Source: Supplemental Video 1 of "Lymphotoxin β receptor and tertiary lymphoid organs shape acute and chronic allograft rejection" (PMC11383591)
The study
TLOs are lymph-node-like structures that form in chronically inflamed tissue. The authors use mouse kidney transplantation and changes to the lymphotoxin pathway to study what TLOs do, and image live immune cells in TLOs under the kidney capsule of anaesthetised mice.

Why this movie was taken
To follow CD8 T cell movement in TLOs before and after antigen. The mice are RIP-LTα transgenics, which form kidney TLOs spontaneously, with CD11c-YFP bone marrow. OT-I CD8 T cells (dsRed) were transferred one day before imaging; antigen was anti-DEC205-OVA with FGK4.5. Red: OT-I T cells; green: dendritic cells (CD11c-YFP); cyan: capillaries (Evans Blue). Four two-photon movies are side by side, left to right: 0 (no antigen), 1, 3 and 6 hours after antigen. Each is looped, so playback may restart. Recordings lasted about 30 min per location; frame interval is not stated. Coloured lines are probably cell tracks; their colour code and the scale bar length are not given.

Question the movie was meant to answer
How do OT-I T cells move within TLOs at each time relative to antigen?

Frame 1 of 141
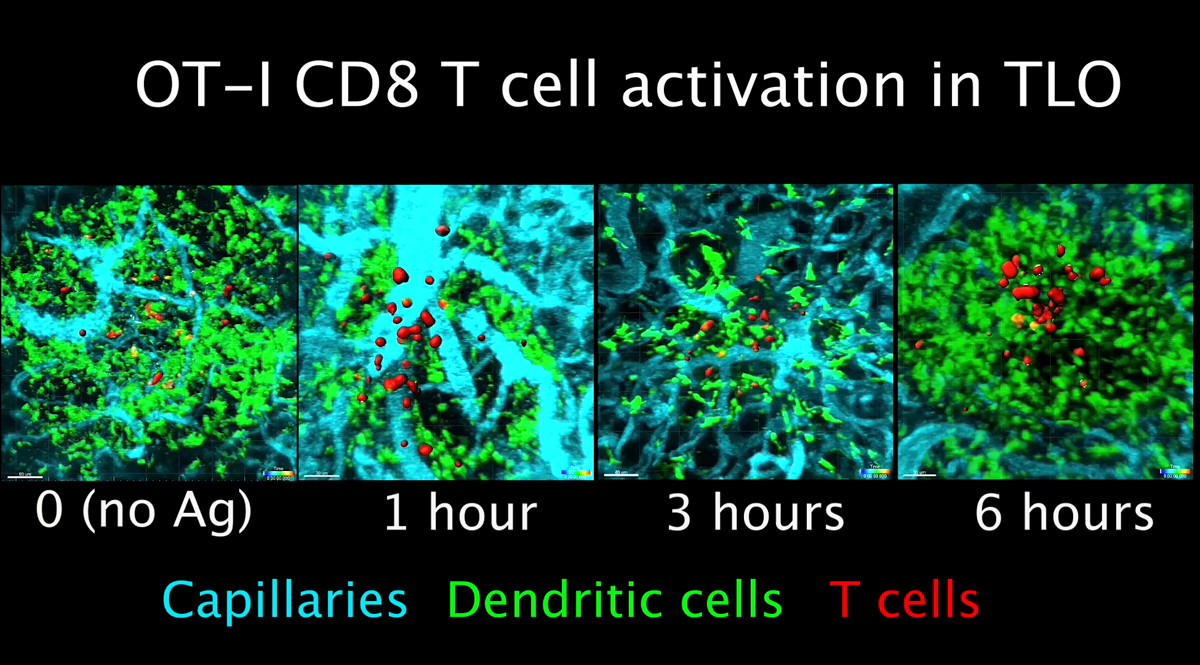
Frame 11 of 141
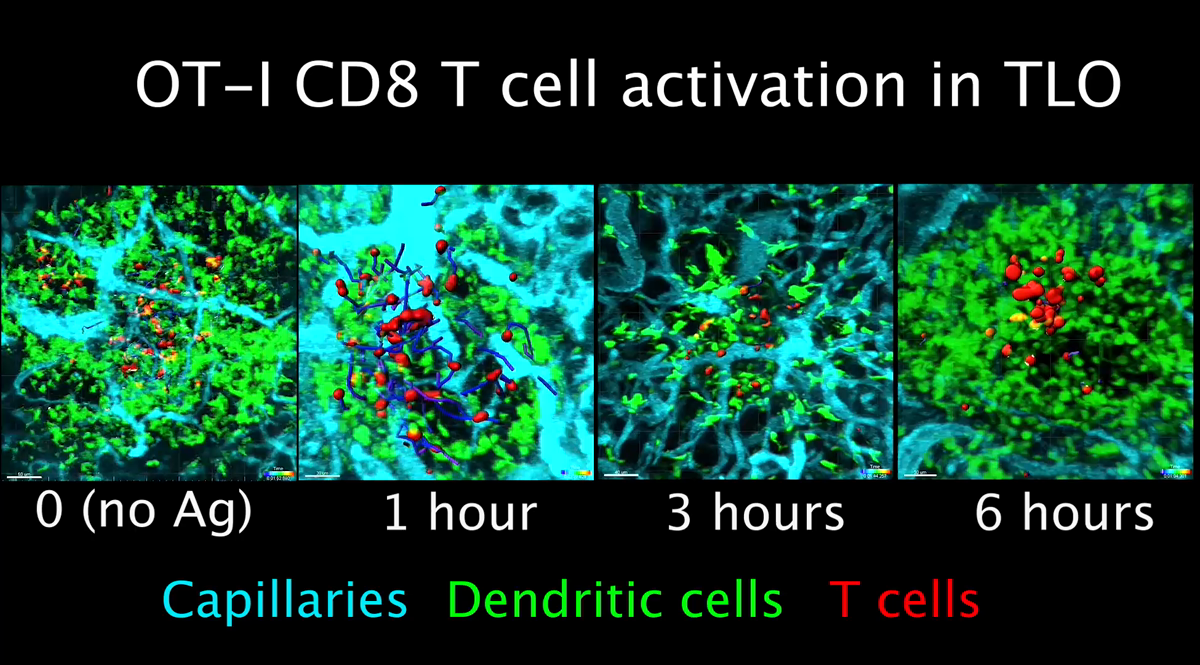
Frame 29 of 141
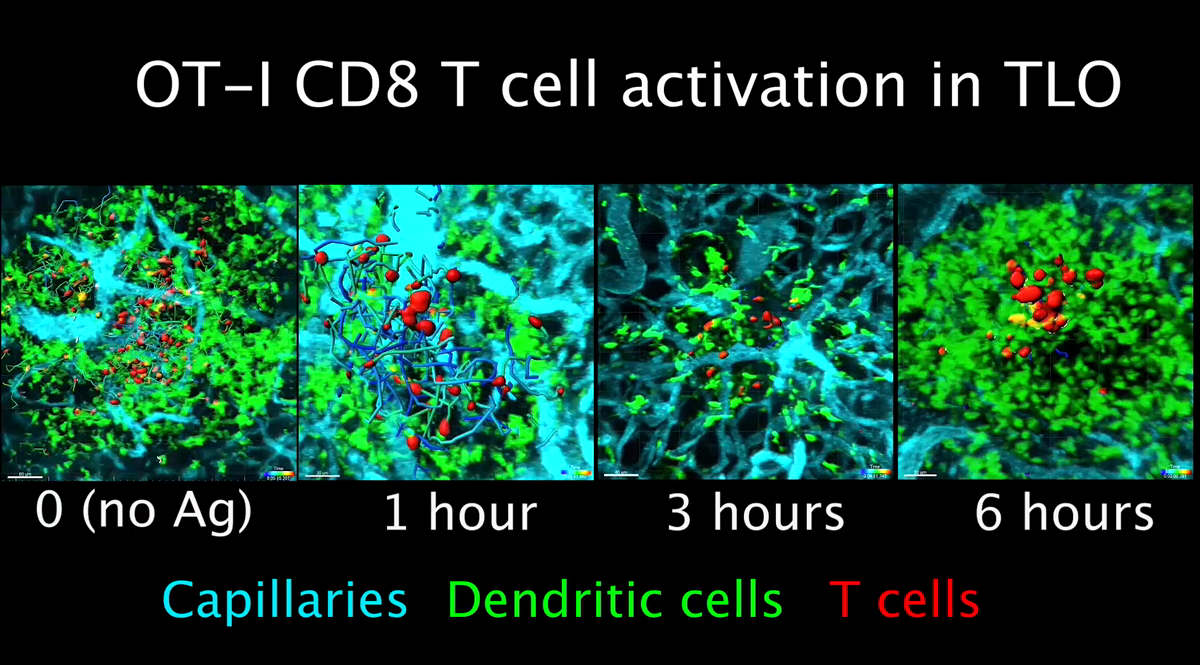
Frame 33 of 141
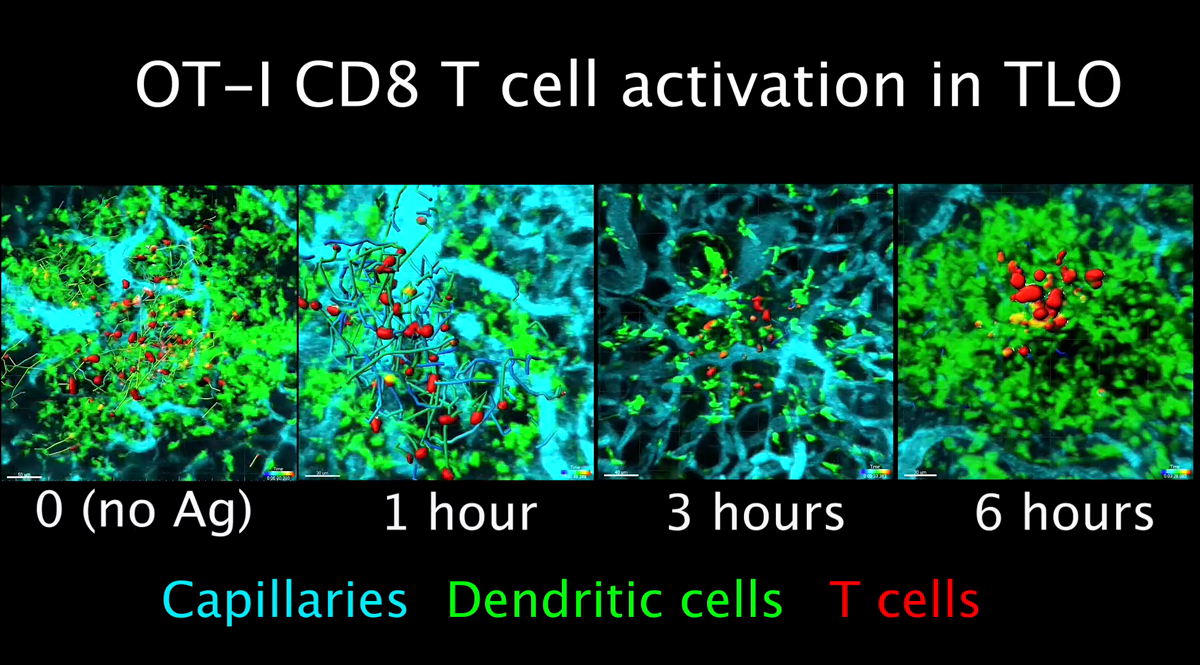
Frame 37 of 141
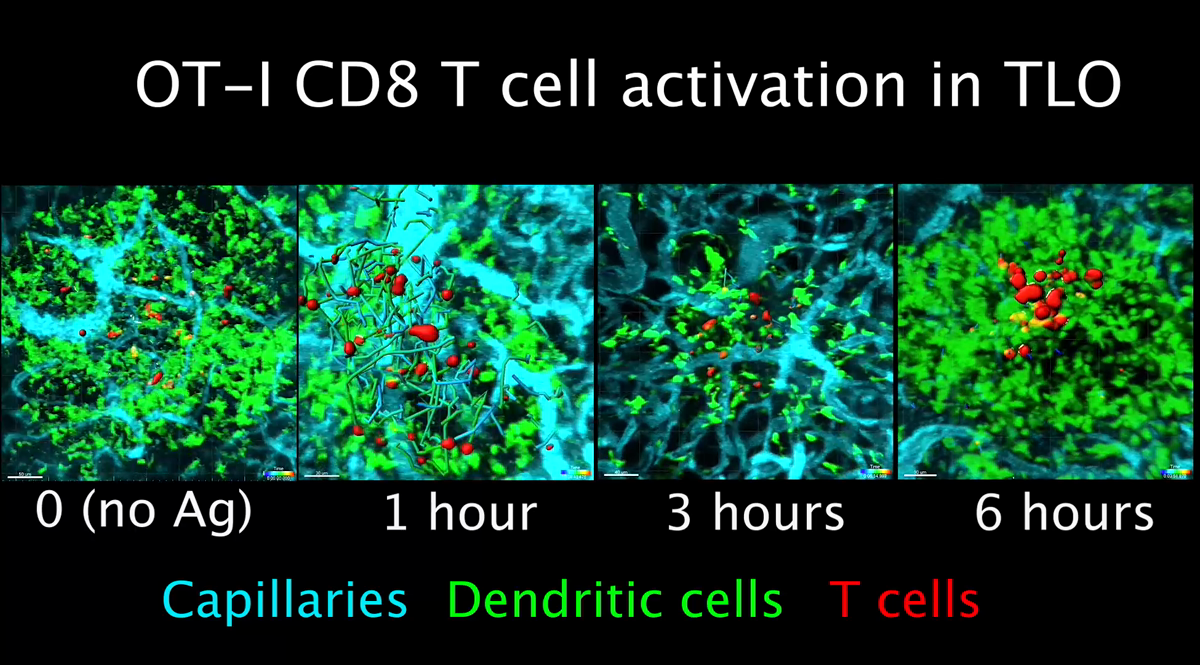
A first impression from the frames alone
OT-I cells are held in one off-centre patch although dendritic cells fill the whole field. Seen: throughout the only pass (about 15 min by the panel clock), most OT-I cells stay in one compact group beside a dendritic cell-poor core, while most of the dendritic cell field holds few or none. Antigen delivered through DEC205 might be expected to hold T cells wherever DEC205-bearing cells lie. Inference: a small subset of cross-presenting dendritic cells may do most of the holding, or the group may mark a T cell zone inside the TLO. T cells attracting one another is a third possibility. The movie does not separate these, and where the cells sat before antigen at this site is unknown.

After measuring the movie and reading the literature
Arrested T cells sit in one TLO zone
At one site imaged six hours after antigen, most transferred killer T cells sit nearly still in one part of the kidney lymphoid structure, but such cells are also confined to part of the one structure shown without antigen, so the patch is most simply a T cell zone.

First, what could not be tested. This is one 6 h site in one TLO; that TLO was not seen before antigen, and no marker of T zone, B cells or dendritic cell subset was imaged. The cause of the patch is therefore inferred.

The observation holds. About two thirds of roughly 20 OT-I objects lie in a disc covering 12% of the dendritic cell footprint. They are tighter than random placement on dendritic cell area in 12 of 12 sampled frames, all from this one site. Random draws of dendritic cells fail at the expected rate. Nothing loops and drift is small. Two qualifications: a third of the cells lie outside the disc, and the patch is only about 18 um from the field's centroid.

'Held in one patch' combines two things. The first is that cells stop. At a matched 130 seconds, 69% of red pixels stay red at 6 h against 5.8% without antigen. The paper plots this as lower speed and more arrest.

The second is where they stop. At the no-antigen site OT-I cells are also tighter than random in 12 of 12 frames, with a median ratio near 0.50 against 0.41 at 6 h and overlapping ranges. Confinement thus does not require antigen, at least there. At 1 h and 3 h it is weaker: 10 and 9 of 12 frames. The paper says naive T and B cells occupy distinct zones, and its Figure 4B shows OT-I cells packed in one part of a TLO. Figure 4C at 6 h appears to be this same site, flipped.

My best account is that OT-I cells had gathered in a T cell zone and then stopped, about 70%. I lowered this after a further test went partly against it. Tracked speed is not different inside and beyond 75 um (35 against 8 tracks, p 0.84), but that has little power and tracking favours slow cells. Pixel persistence falls from 0.72 inside to 0.31 far away. Smaller distant objects may explain that, or cells may be held more firmly inside. A local niche of presenting dendritic cells therefore remains at about 18%. Such OT-I clusters are known in lymph nodes. The reader offered both ideas; the movie does not decide between them, as the reader said.

Zones and arrest are in the source paper, and segregated T zones are general TLO knowledge. What is left as new is the measured position of arrested cells at one site, a small addition. Imaging OT-I and polyclonal CD8 cells together in one TLO before and after antigen, then staining it for T zone and dendritic cell subset, would decide the cause.

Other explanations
1. A local niche of presenting DCs (perhaps a subset) holds the cells: about 18% as main cause. For: lowest ratio at 6 h; persistence 0.72 inside vs 0.31 beyond 75 um; OT-I clusters on CD8a+ DCs are known in lymph nodes. Against: confinement at the no-antigen site (12 of 12 frames); tracked speed not different (35 vs 8 tracks, p 0.84; 58 s net 1.9 vs 3.3 um, p 0.21), but 8 distant tracks give little power and tracking selects slow cells. Distant objects are smaller, which alone lowers persistence. No subset marker: untested. 2. T cell-T cell attraction or adhesion: about 7%. For: touching surfaces. Against: in-patch count nearly flat over 15 min (13.7 to 14.4). Earlier attraction untested. 3. Rendering, depth or threshold artefact as main cause: about 5%. For: projection of a stack up to 70 um deep. Against: cells are shown elsewhere in the field; random DC control behaves; the wider Figure 4C view shows the same group.

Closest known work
Nearest: PMC11383591 (source, opened): naive cells in zones, OT-I arrest by 6 h; left as new: only the measured position of arrested cells at one site. PMC4450069 (passages opened): OT-I clusters on CD8a+ DCs in lymph node paracortex and cortical ridge 8 h after sporozoites; same: early local OT-I clusters; differs: lymph node, parasite antigen, fixed sections. PMC6930186 (review, passages opened): mature TLOs have segregated T cell zones; differs: no live imaging in those passages. PMC4678289 (passages opened): artery TLOs recruit naive T cells; differs: no antigen time course in those passages. PMC6682365 (search abstract only): stable OT-II-DC contacts in lymph nodes; differs: CD4 cells.

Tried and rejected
Drift as cause of stillness: up to about 4 px, rejected. Looping at 6 h: none. Recruitment into the patch: 13.7 to 14.4 inside, 6.8 to 9.1 outside, not supported. My first statement that cells outside are equally slow is withdrawn: only 8 tracks lie beyond 75 um, and persistence there is lower. My comparison of persistence at equal frame lag was replaced by equal time. Green density in the patch not used: red hides it. A check could include the red of the time bar and had 7 of 8 frames at 0 h below 0.05; checks mask the bar. 346 tracks under 10 frames were dropped, so speeds favour slow cells.

